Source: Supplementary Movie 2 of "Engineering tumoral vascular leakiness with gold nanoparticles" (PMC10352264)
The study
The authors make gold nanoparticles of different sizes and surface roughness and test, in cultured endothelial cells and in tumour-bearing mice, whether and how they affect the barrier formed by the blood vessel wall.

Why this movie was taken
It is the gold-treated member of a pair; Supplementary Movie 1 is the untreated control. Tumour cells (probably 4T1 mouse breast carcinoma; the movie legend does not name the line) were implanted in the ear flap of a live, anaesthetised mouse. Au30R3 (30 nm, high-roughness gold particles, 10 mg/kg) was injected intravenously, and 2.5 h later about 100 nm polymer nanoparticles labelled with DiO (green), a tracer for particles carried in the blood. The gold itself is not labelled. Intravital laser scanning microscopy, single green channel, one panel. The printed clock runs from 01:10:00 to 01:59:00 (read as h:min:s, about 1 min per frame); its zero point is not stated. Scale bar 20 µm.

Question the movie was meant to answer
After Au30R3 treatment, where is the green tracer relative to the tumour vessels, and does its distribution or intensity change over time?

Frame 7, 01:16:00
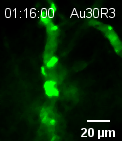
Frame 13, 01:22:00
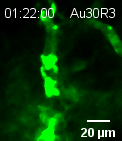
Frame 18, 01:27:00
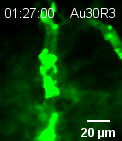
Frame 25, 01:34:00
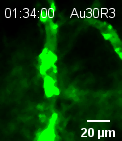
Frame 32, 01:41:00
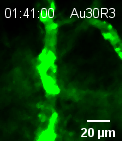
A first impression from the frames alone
Rapid in-place growth of lobed masses looks like cell swarming or thrombus formation that plugs a tumour vessel. Seen: the upper mass goes from absent at 01:14 to a rod at 01:15-01:16, a V shape at 01:17, an X shape at 01:21 and a mass spanning the lumen at 01:22. A second mass fills the lower vessel at 01:17-01:21. Both then hold position for over 35 min. Between the largest body and the lower mass, the lumen stays much dimmer than the lumen above, whereas at 01:10 the glow was continuous. Established: leukocyte clusters and platelet-rich thrombi trap circulating particles, and exposed or activated endothelium recruits them. Inference: the vessel may become partly blocked, so the treatment could alter perfusion as well as permeability, and upstream pressure could itself promote leakage. The depth shift may explain some of the dim lower segment.

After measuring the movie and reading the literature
Tracer clumps grow in place along tumour vessel
In one tumour vessel of a gold-treated mouse, bright clumps of injected tracer grow in place over about ten minutes and stay; the vessel beyond them was already dim, fades further for a while and then brightens again with the clump still there, so a lasting plug is not supported and the make-up of the clump is unknown.

The main tests are missing: this movie has no depth stack, flow scan or blood-cell label. What follows concerns one vessel.

The growth is real. In a vessel about 10 µm wide a rod appears at 01:15 on the right edge, facing a strip already present on the left. By 01:22 bright material bridges the projected vessel, and it then fuses with a body present from the first frame. A second mass fills the lower vessel from 01:16 to 01:22. Both persist. The field jumps once, at 01:11-01:12, and is steady afterwards. The single control movie shows a one-step brightening and few persistent bright pixels (14 against 593).

Does it plug the vessel? The dim segment beyond was the main evidence. Most of its dimming happens at the refocus, before the upper mass exists. My first check, on raw brightness, found no further dimming. Subtracting the surrounding leak changes that: relative to the upstream lumen the signal falls from 0.56 to 0.25 as the mass bridges, then climbs to 0.70 while the mass still spans the vessel. A lasting plug is therefore unlikely. A brief, partial obstruction remains possible, although rising leak glow on both sides may exaggerate the dip. Upstream flicker recurs beyond the mass (0.45), but one shifted null reaches 0.48 and shared focus is not excluded.

What it is made of is untested. I favour tracer clusters on or outside the wall (about 45%), because growth starts at the edges, later bulges past the left edge, and similar PLGA particles are known to form clusters hugging 4T1 vessels without gold (PMC10674452). Against this, early growth stays inside the vessel outline. A tracer-trapping platelet or leukocyte aggregate is about 35%; merging platelet foci are known in inflamed venules. The three treated H&E fields and three CD31 fields show no evident clots to me, but they are other tumours without clot stains.

The source paper reports the build-up as an 'aneurysm-like phase' before a leak burst, and Fig. 3j plots it; that series is one mouse per group. It does not discuss lobed bodies, clots or flow. What remains new is small: edge-to-edge bridging at one-minute steps, with a dip and recovery beyond it, in one vessel. The practical point is that bright, stationary, saturated material contributes to what this movie shows as tracer in the vessel.

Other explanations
1. Platelet or leukocyte aggregate trapping tracer, at most partly or briefly obstructing: about 35% (raised after). For: lobed in-place growth, merging foci, initial confinement to the vessel outline, transient net dip beyond it; merging platelet foci in inflamed venules are established (PMC6828708). Against: no cell or clot label, no moving cell resolved; no clot-filled lumen evident to me in the 3 Au30R3 H&E fields and 3 CD31 fields of Suppl. Figs 24-25, though these are few fields, other tumours, not stained for clots, and some round holes may not be vessels.
2. Lasting full plug whose upstream pressure causes leak: about 5%. Against: dimming begins at the refocus before the mass, and net signal recovers with the mass in place. Leak right of the vessel reads 25, 29, 34 at f3-5, before the upper mass, but f2-3 includes the refocus and the body below existed from f1, so order is suggestive only.
3. Aneurysm-like ballooning (authors): about 5%. The mass is lobed with a hole, and the lumen above does not widen (x 46-57 at f5, 46-55 at f50); the late one-sided bulge fits partly.
4. Cell-free tracer aggregate stuck in the lumen: about 7%.
5. Refocus or drift alone: about 3%; explains f2-f3, not progressive growth in a registered field.

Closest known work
PMC10674452 (opened), nearest: 4T1 tumours and PLGA particles of similar size; clusters of varying size along vessels over 20-30 min, some 'hugging' the vessel, outside the endothelium, no direct neutrophil role. No gold, earlier timing. Left as new: minute-by-minute edge-to-edge bridging in one gold-treated vessel, and the dip and recovery beyond it.
PMC10352264 (source, opened): same growth, read as tracer build-up and 'aneurysm-like'; lobed bodies and flow not examined.
PMC6828708 (opened): platelet foci merge and occlude inflamed venules; cremaster muscle, light injury, labelled cells.
PMC8564447 (not opened, search abstract only): framework for gold-induced endothelial leakiness.
My searches found no direct report of gold-induced tumour-vessel clots; this is a limited search.

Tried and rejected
Drift, splice: only one step, at f2-f3. 'The segment below never dims further': my own first reading from raw values, withdrawn after flank subtraction showed 0.56 to 0.25 and then recovery to 0.70. Flicker as proof of flow: not accepted; 0.45 net, null 95th 0.25 but maximum 0.48, partial 0.39. The same measure in the control gives 0.75 between adjoining stretches and 0.33 to a distant one, so it can detect a shared signal. Leak-before-mass: suggestive only, because of the refocus. Brightness kinetics inside masses: saturated, unusable.

